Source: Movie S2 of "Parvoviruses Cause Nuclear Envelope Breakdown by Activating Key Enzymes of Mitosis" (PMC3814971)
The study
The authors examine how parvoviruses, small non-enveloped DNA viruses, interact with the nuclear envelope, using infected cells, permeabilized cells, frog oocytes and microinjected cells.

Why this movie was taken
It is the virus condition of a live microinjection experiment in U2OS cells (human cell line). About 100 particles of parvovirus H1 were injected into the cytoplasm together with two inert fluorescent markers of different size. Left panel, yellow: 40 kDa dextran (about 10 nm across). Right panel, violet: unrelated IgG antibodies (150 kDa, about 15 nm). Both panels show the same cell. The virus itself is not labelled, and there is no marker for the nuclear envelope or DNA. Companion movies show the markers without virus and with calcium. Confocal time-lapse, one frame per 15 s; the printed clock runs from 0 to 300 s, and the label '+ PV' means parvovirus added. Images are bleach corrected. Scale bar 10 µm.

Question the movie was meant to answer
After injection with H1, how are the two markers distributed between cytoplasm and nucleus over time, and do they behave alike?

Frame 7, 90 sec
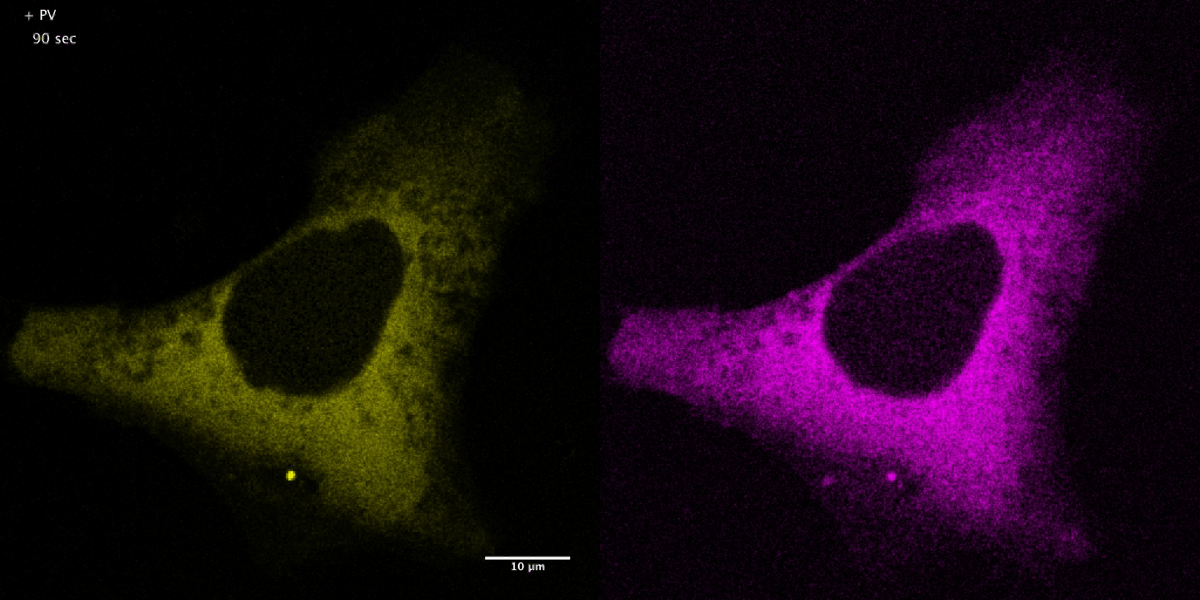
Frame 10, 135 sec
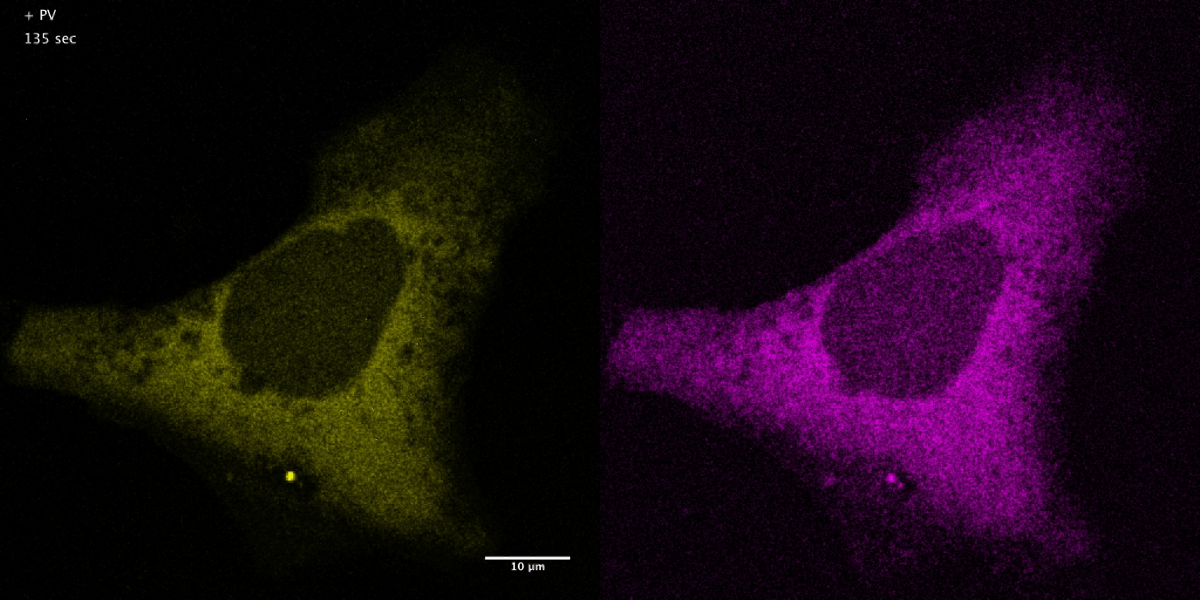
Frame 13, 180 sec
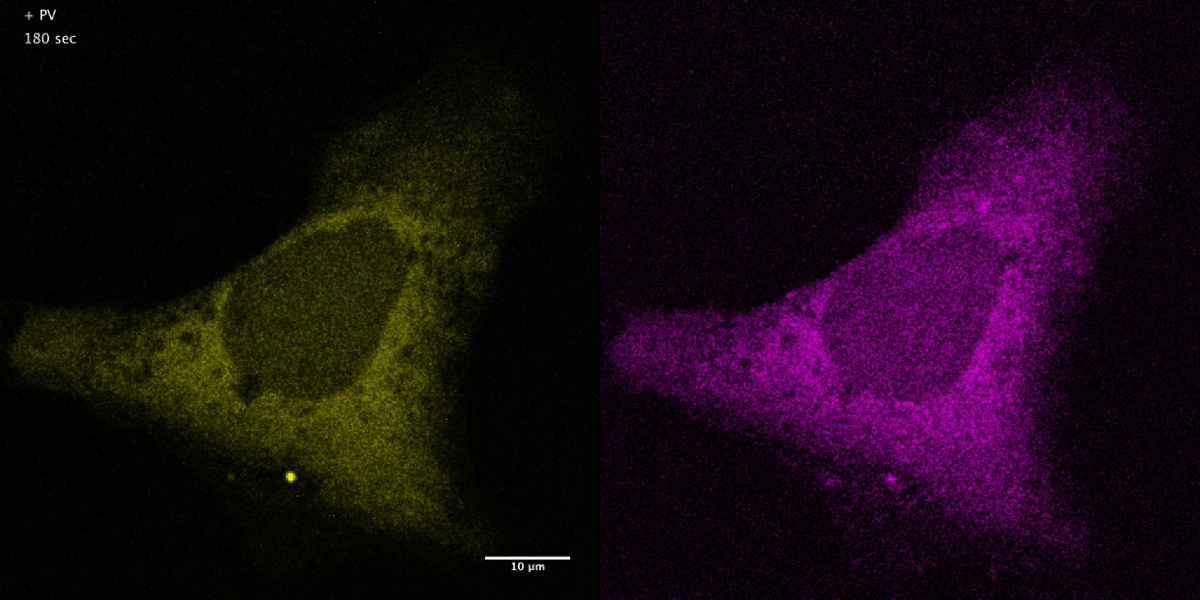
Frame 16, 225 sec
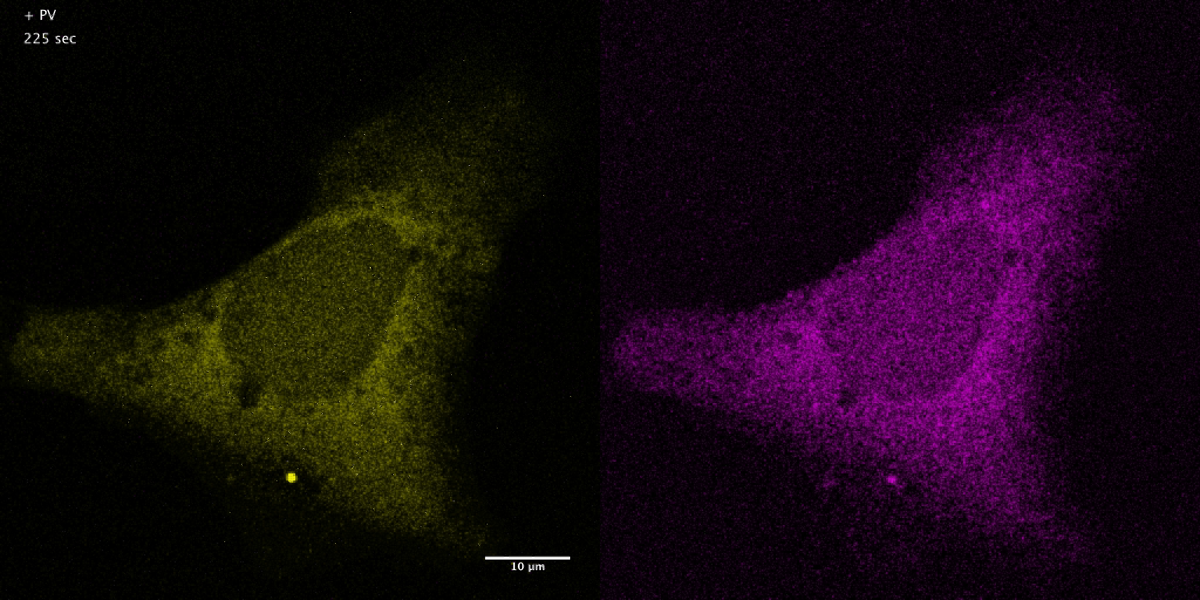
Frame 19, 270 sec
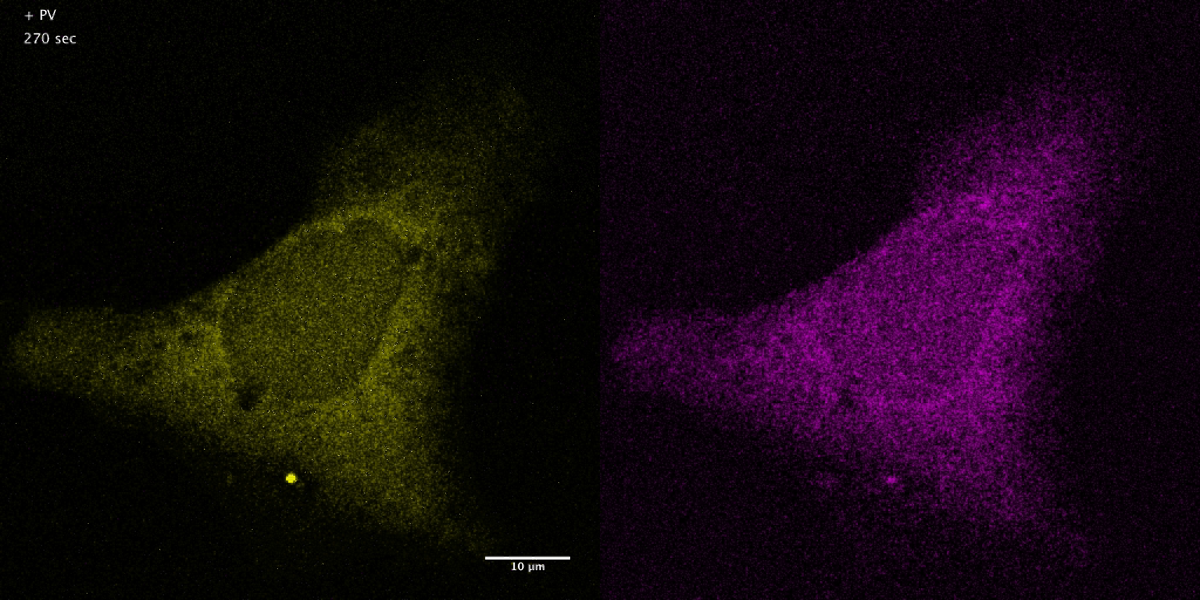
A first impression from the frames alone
Barrier fails like a switch, then dextran and IgG fill the nucleus at almost the same rate. Frames: both markers are excluded to about 75 s, present at about 11% of adjacent cytoplasm at 90 s, about 0.4-0.5 at 135 s, 0.55-0.7 at 180 s and 0.85 at 300 s, with no IgG lag. Inference: these ratios lie close to one saturating curve with a half-time of roughly 70 s from onset, as if a fixed open area appeared within one or two frames and neither grew much nor closed. The late points fall slightly below that curve, so a plateau under 1 or modest resealing remains possible. Established knowledge: an intact FG barrier strongly discriminates 150 kDa IgG from 40 kDa dextran, so equal rates favour openings well above 15 nm. Rough inference: if the nucleus is about 5 µm thick and diffusion is about 10 µm²/s (both assumed), one hole a few tenths of a micrometre in radius, or several smaller ones, would suffice.

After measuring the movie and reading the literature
Virus opens nucleus suddenly to both marker sizes
In the one virus-injected cell filmed, the nucleus abruptly began letting in a small sugar polymer and a larger antibody about 75-90 seconds into the movie and at nearly the same rate, as the authors already report; what opened is not visible.

For the first minute of this movie (one H1 cell) the nucleus excludes both markers: dextran is under 1% and IgG about 2% of the perinuclear cytoplasm. Between 75 and 90 s both jump to 13%, then rise along a saturating curve to 0.95-0.99 at 300 s. Whole-cell dextran stays constant while cytoplasm falls, so material moves inward; drift, saturation and display gain do not explain the step. The one no-virus cell shows no step, only a slow creep.

The first reader's switch-and-fill description is largely right. Mean rate constants are 9-12 x10^-3 per second for both markers, though single intervals are noisy. Three results go against its wording. Dextran is inside at 75 s (+1.4%, about eight standard errors) when IgG is not; that lead of less than a frame may be channel timing or a brief selective stage. IgG then runs slightly faster than dextran, which simple size filtering does not predict. And the late plateau depends on which cytoplasm is the reference, so resealing can be neither claimed nor excluded.

What opened is untested: there is no membrane, pore or DNA marker. Hindered-diffusion arithmetic with assumed radii disfavours narrow channels, but the two markers differ little in solution size and a bias of 10-20% is about as large as the difference between a 25 nm channel and a big hole. I put wide openings at 60% and emptied pores at 25%. The area needed is modest, one hole of about 0.2-0.3 um radius or tens of emptied pores, given assumed thickness and diffusion.

The calcium movie (one cell) also switches suddenly, near 165-180 s, so suddenness is not peculiar to virus. There dextran's fitted initial rate is about 0.0125/s and IgG's 0.003/s, although IgG intervals scatter and the early gap could be nearer two-fold. The authors' own traces agree in direction: dextran meets cytoplasm near 280 s, IgG near 600 s, while the paper calls entry simultaneous. One cell per condition cannot show that the lesions differ in kind.

The main finding is already in the source paper, stated in the text and plotted in Fig. 10B. That plotted record starts near 200 s rather than 78 s, so it appears to be a second H1 record, though a different clock cannot be excluded. A later review restates the phenomenon. Only the rate constants, the rough area and the calcium contrast are additions. A decisive test would need replicate cells, larger dextrans, simultaneous fast channels and a membrane marker in both conditions.

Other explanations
1) Dilated or emptied pores in an intact membrane, about 25%. For: the permeability equals only some 70-105 emptied pores with hindrance; early dextran lead. Against: expected ratio about 0.7, observed about 1. Not excluded. 
2) Injection damage, about 5%. For: onset at about 78 s of the clock is before the paper's stated 128-395 s range, and an injection blob is still visible in the first frames. Against: exclusion holds for five frames; 1 of 1 no-virus cell stays closed. 
3) Focus, drift or correction artefact, about 3%. Against: nuclear dextran rises about 50-fold while cytoplasm falls and total stays constant. 
4) Lesion that keeps growing, about 7%. For: dextran's mean rate is slightly higher later (9.3 to 11.6). Against: IgG's is not (10.4 to 9.8). 
5) Partial resealing: not supported, not excluded, because the plateau is reference-dependent. 
Separately, the early dextran signal: channel timing or technical (about 65%) versus a short size-selective stage (about 35%); the movie cannot decide, as scan order is not given in the passages read.

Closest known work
Nearest: PMC3814971 (source, opened) reports and plots the same event. Left as new: only rate constants, an order-of-magnitude open area, and the unremarked slower IgG entry with calcium. 
PMC9805091 (opened): review, permeabilisation within minutes and transient local holes; no two-marker kinetics in the passages read. 
PMC9773396 (opened): higher envelope permeability late in canine parvovirus infection, by photobleaching; different stage. 
PMC10355831 (opened): stepwise mitotic pore disassembly in worm embryos permeabilises nuclei without needing lamina loss; different trigger. 
PMC7028370 found, not opened. PMC2172766 not in the open collection, so untested.

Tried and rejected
First nuclear masks included the whole frame or an outside triangle and were discarded; one script crashed and was rerun. Fixed boxes in the no-virus movie gave ratios up to 0.28, because the cytoplasm box was in a dimming region; the ring measure replaced them. Single entry site: at 75 s dextran excess is larger in the top half (0.0177 +/- 0.0015) than the bottom (0.0112 +/- 0.0012) and maps show a top bias to 90 s, but a bright spot at the upper notch precedes the step and the bias vanishes by 105-120 s; no entry point claimed. A dark bump at the lower-left nuclear edge from 90 s may be a bleb or vesicle; untestable without a membrane or DNA marker. Claims of 'no resealing' and of a fitted plateau below 1 were dropped.

